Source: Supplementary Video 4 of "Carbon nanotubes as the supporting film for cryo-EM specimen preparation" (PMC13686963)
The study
The authors make electron microscopy grids covered with a network of carbon nanotubes (CNTs), and test them as a support for purified proteins and for cells grown directly on the grid.

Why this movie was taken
It is the glass-slide part of a comparison between cells on glass and cells on CNT grids, imaged at different heights in the same confocal dish. The cells are Normal Rat Kidney epithelial (NRK) cells stably expressing the tetraspanin Tspan7 fused to GFP (green), the only marker. Single panel, live confocal imaging. The methods for this comparison give a 20x objective, z-stacks with 1.13 µm steps, one time point every 16.5 min, and about 12 h of culture before imaging; that these settings apply to this file is inferred. There are 43 frames, with no printed clock or scale bar. How the z-stack was turned into the displayed image is not stated for this movie.

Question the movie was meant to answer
How do NRK cells behave on glass over many hours, in position and shape, as a reference for cells on CNT grids?

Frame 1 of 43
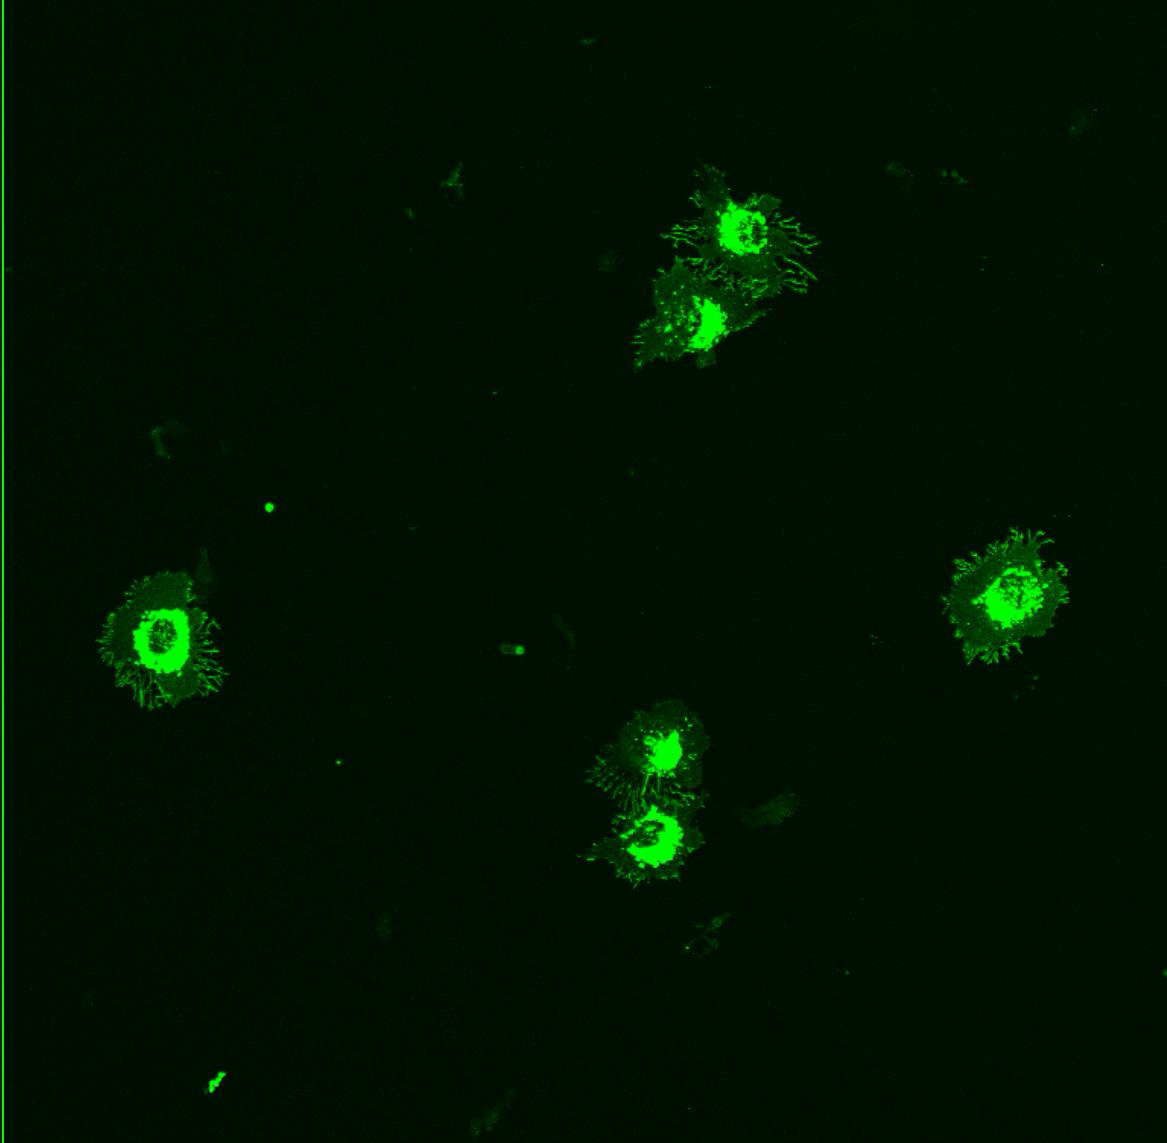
Normal rat kidney epithelial cells are attached to glass at low density, so most of their edge is free of neighbours and they have room to crawl. On a rigid, adhesive surface such cells normally push out actin-driven lamellae, grip through integrins and pull the rear forward with myosin. Tspan7-GFP, a four-pass membrane protein, reports the plasma membrane and the membranes that traffic to and from it. In other work on NRK cells, tetraspanins also concentrate in the retraction fibres left behind migrating cells and in the migrasomes that swell on them. The movie asks how far these cells travel and how they change shape on glass, as a reference for CNT grids.

Six brightly labelled cells, two alone and two close pairs, are already well spread. Tspan7 is densest around the nucleus, probably in Golgi and endolysosomal membranes, with separate puncta further out, while the thin surrounding lamella is dimmer. Fine Tspan7-rich fibres fringe much of each edge. They could be filopodia or retraction fibres, and one frame cannot tell which. Because they surround most of the isolated cells and no long trail is visible, those cells show no clear front or rear yet. The faint patches between them may be low-expressing cells or membrane remnants.

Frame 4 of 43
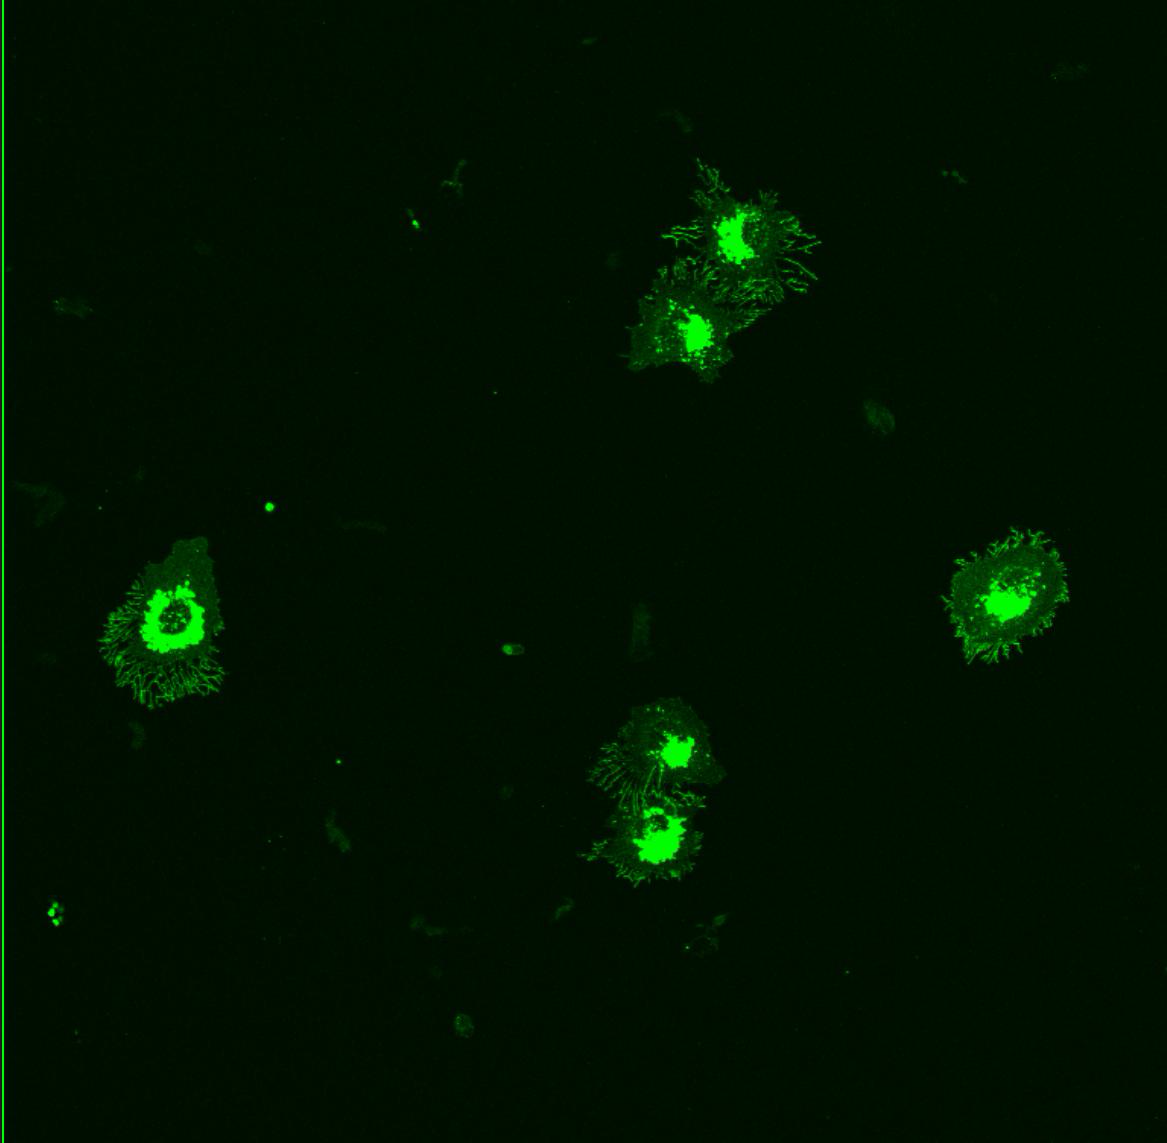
The lone cell on the left has polarised and begun to crawl. Its lamella advances on one side as a broad, nearly smooth sheet, probably driven by branched actin, and the Tspan7-rich perinuclear ring follows. On the opposite side the fibre tips stay fixed on the glass while the fibres become more exposed as the cell body withdraws. That identifies most of these rear fibres as retraction fibres, probably held by residual integrin adhesions, rather than filopodia. The fibres on the advancing flank are no longer distinct, probably overrun by the lamella.

One cell of each pair shows a weaker version, spreading away from its anchored fibres. The lone cell on the right keeps its outline and fringe, but its perinuclear Tspan7 gathers to one side, so internal membranes can rearrange without net migration.

Many faint patches change position between frames, so they are not fixed remnants as I had allowed; they are probably dim motile cells, or drifting material. A few stay put and could still be remnants.

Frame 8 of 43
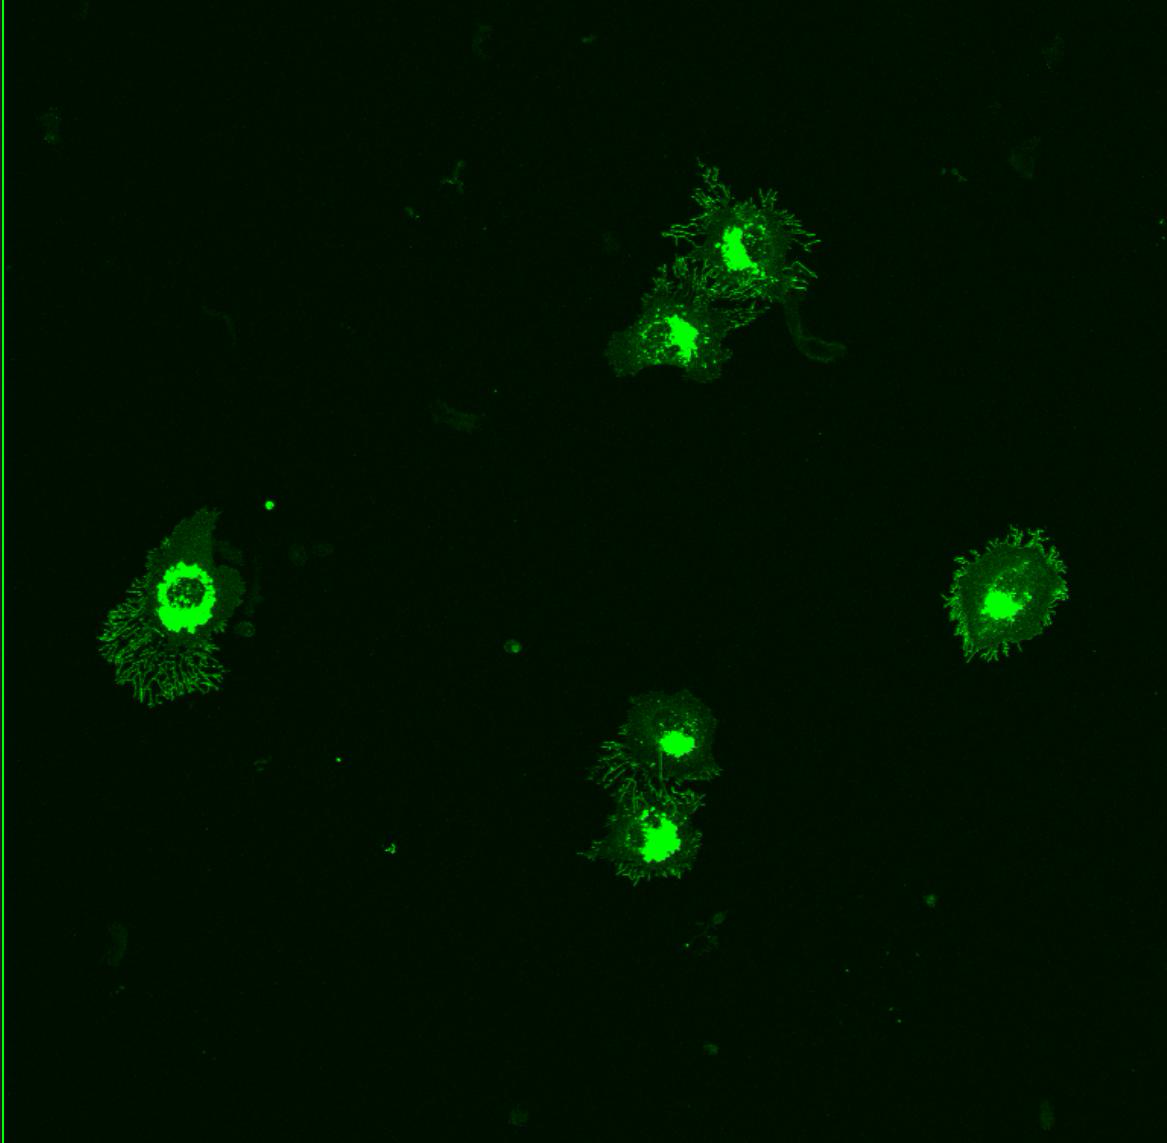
The left lone cell keeps crawling, and its rear fibres show how it pays out membrane. The perinuclear Tspan7 ring advances about two-fifths of its own width, in roughly an hour if the stated interval applies, while the fibre tips stay put and a longer, branched network is exposed behind it. This strengthens the retraction-fibre reading. The front is less steady: its broad lamella narrows to a point, and by the last frame a smooth lobe bulges from one flank, probably a competing protrusion that could turn the cell.

In the upper pair, the lower cell spreads away from its partner, shifting its perinuclear Tspan7 the same way. The upper cell is not simply anchored: its fibre tips hold, but its perinuclear Tspan7 shifts about as far in the direction of its partner, so it follows rather than separates. In the lower pair, the upper cell shifts more weakly away from a stationary partner. The right lone cell remains anchored.

Most faint patches reappear in unrelated places each frame, so drifting material now seems likelier than the crawling cells I favoured. One curved strip arrived beside the upper pair and has stayed, probably caught there.

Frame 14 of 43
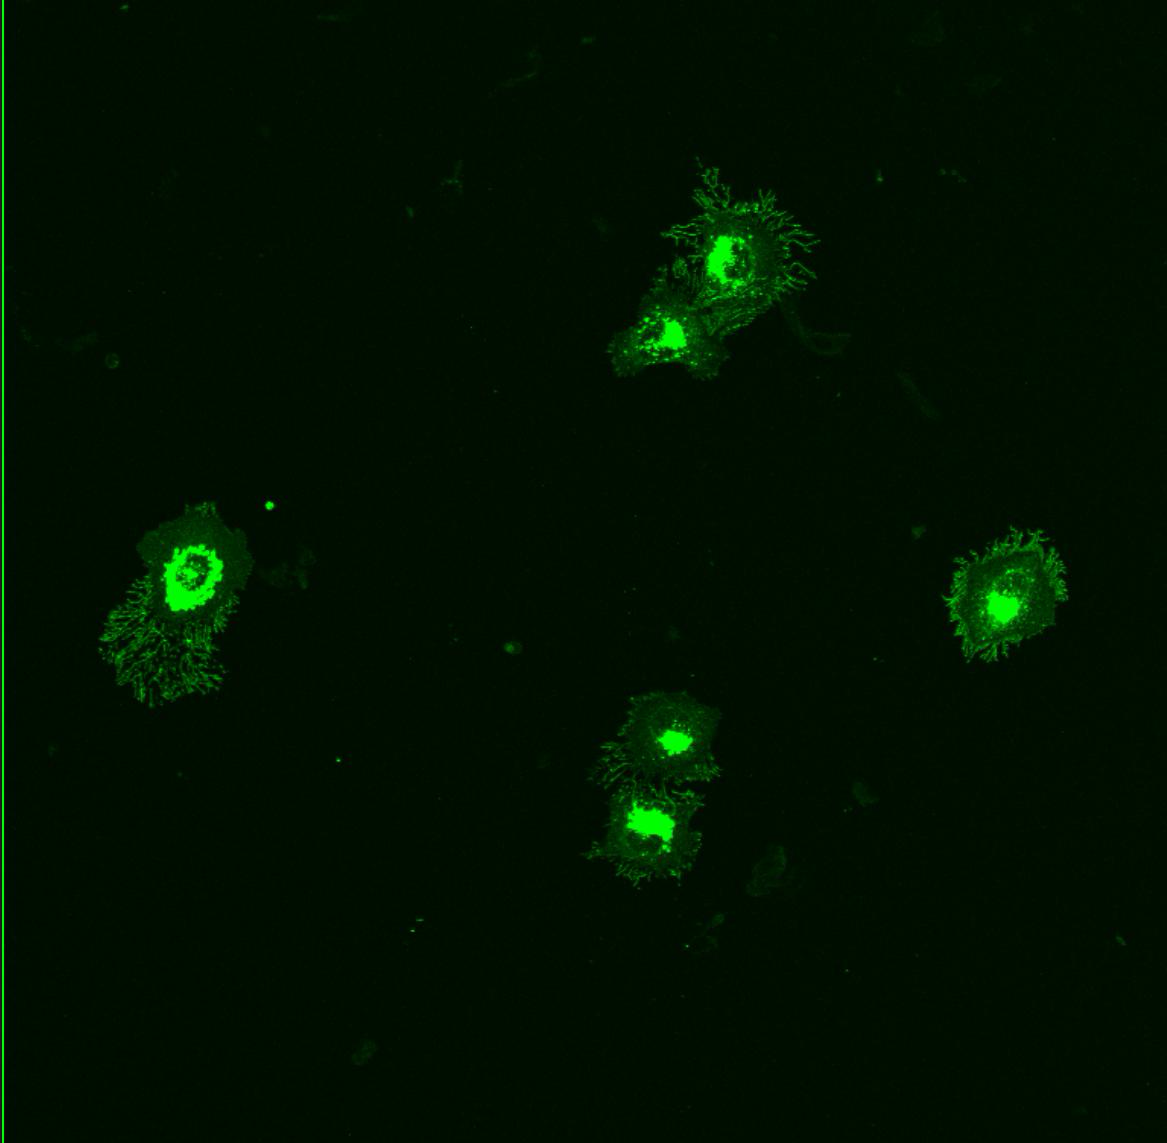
The left lone cell keeps one direction of travel and brings its body up behind a front that has nearly stopped. The side lobe I thought might turn it is quickly absorbed into one broad lamella. The leading tip then gains little ground, while the perinuclear Tspan7 ring moves forward by about a third of its width, probably pulled by actomyosin, and itself stops by about frame 12. The rear fibre tips hold their places, so the adhesions there outlast the cell's passage. Bright short spikes now mark the stalled tip; slight edge withdrawal or new filopodia could explain them.

In the upper pair, the upper cell keeps moving its body toward its partner. Its nucleus and perinuclear Tspan7 shift that way, its outer fibres become more exposed, and its streaked lamella spreads across the fibres between them, so contact is not stopping it yet. The partner's front has stalled.

In the lower pair, the lower cell gathers its perinuclear Tspan7 on the side facing its neighbour, with little change in outline. That could be Golgi reorientation before migration, or only internal rearrangement. The right lone cell stays put.

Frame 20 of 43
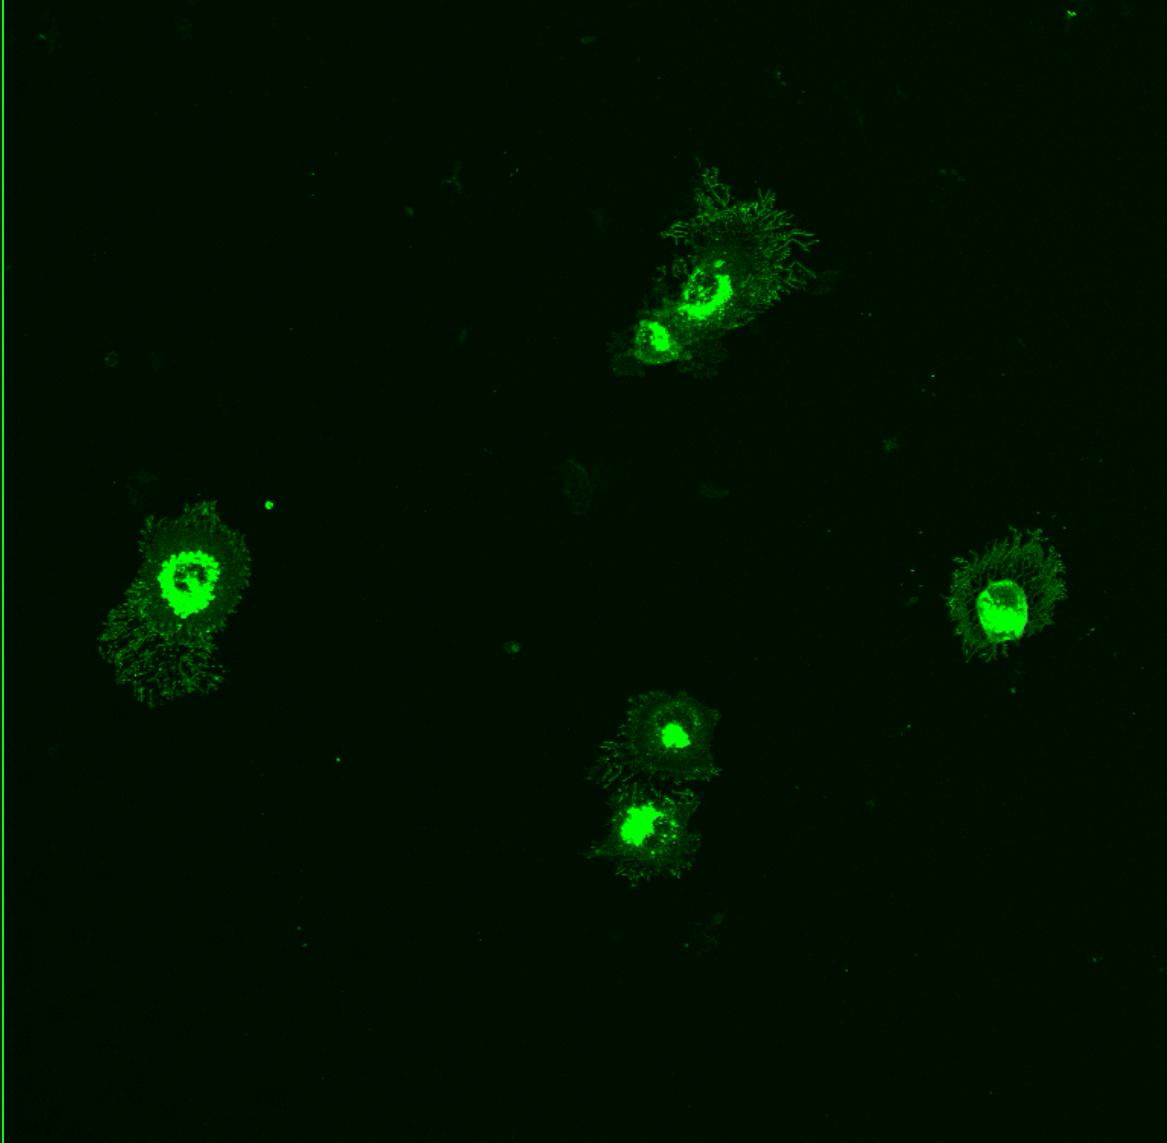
The right lone cell stops being spread and rounds up, pulling its lamella inward while its adhesions hold. Its body contracts sharply at frame 17, by frame 18 it is a smooth, bright-rimmed ball inside its old footprint, and by frame 20 the ball has broadened. Radial Tspan7-rich fibres now fill the gap, their outer tips unmoved, so these are retraction fibres. Entry into mitosis could explain this, but in other work interphase cells that partly lose adhesion also round up by actomyosin and leave such fibres (PMC10165398). No division is visible and the internal Tspan7 remains massed on one side, so contraction from stress or early death remains possible.

In the upper pair, the lower cell collapses within one interval: at frame 15 it is a small ball with dim rounded lobes beside it, probably large blebs, and faint remains of its lamella around it. It then partly respreads into an angular body over frames 16 to 20, well short of its former area, so this contraction is partly reversible. Its partner keeps moving its nucleus and perinuclear ring toward it, exposing more fibres behind.

The left cell has stalled; its ring slips slightly back toward the rear, and a fringe along its front favours slight withdrawal. In the lower pair, the lower cell's internal Tspan7 swings sideways without migration, weakening my idea of Golgi reorientation before crawling.

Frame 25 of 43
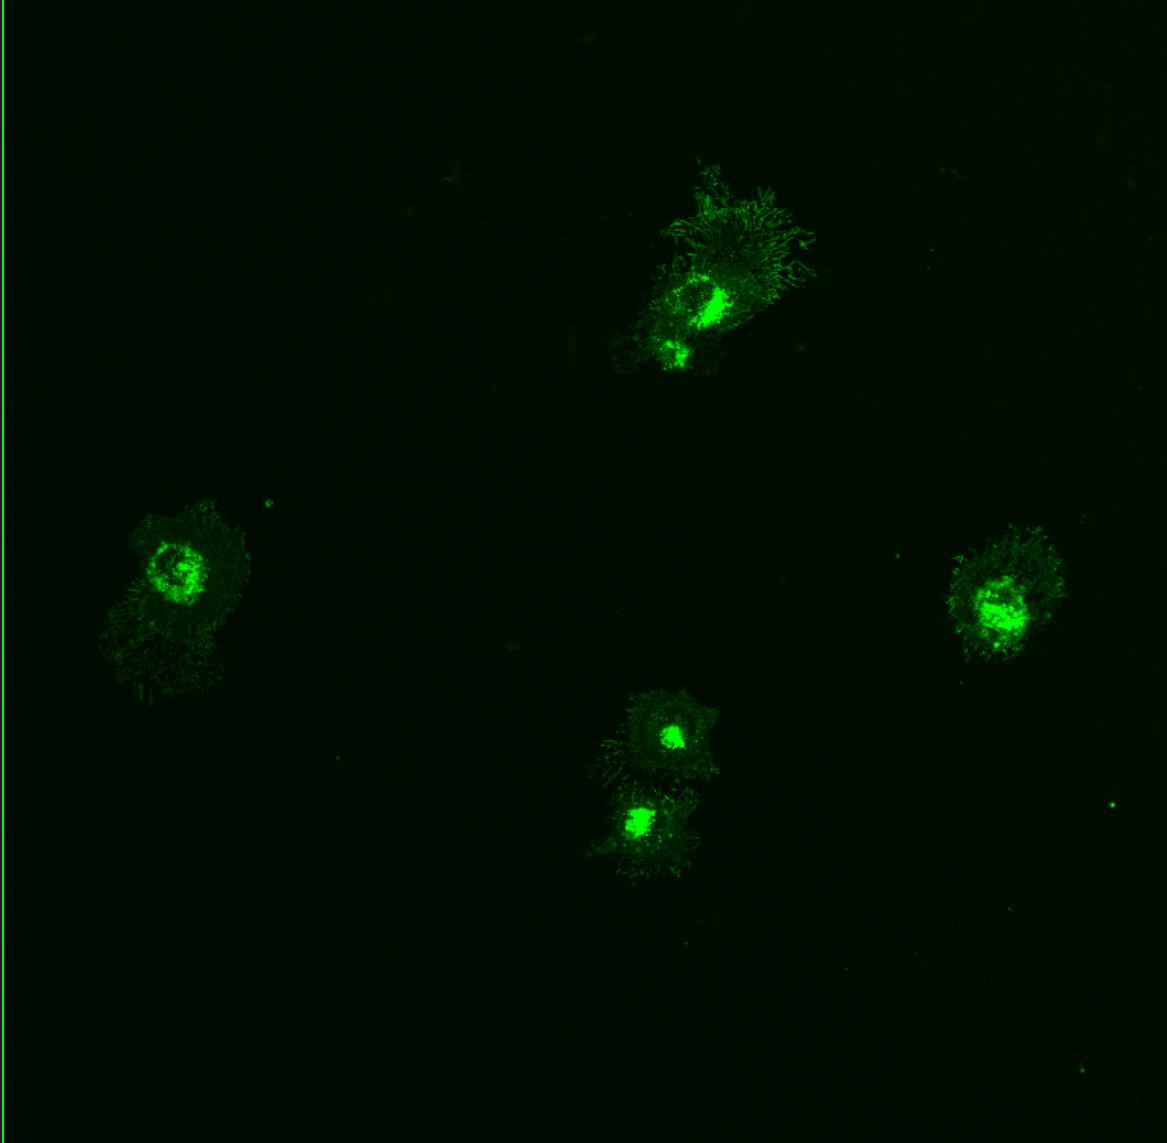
The right lone cell stays contracted instead of dividing. Its body remains a smooth-rimmed ball through frame 23, then its rim breaks into a ragged, punctate edge at frames 24 and 25, with its tethered fibre tips unmoved. It has been compact for about two hours if the stated interval applies, with no furrow or daughters. In the companion movie of these cells on CNTs, a rounded cell splits in two about four frames after becoming a ball, so ordinary mitosis now seems less likely here. The raggedness begins while neighbouring cells are still sharp, so it is probably real: blebbing in early death, or early respreading. The strong dimming at frame 25 is different. The left cell and the fixed spot beside it dim together, so that is probably focus rather than Tspan7 loss.

The left cell may be starting to turn. Its perinuclear ring drifts gradually sideways, and a smooth lobe spreads on that flank, probably new lamella.

In the upper pair, the upper cell gathers its internal Tspan7 to one side of its nucleus. Its partner loses its partial respreading, rounds into a ball over frames 21 to 23, then shrinks further and shifts slightly. The lower pair remains anchored.

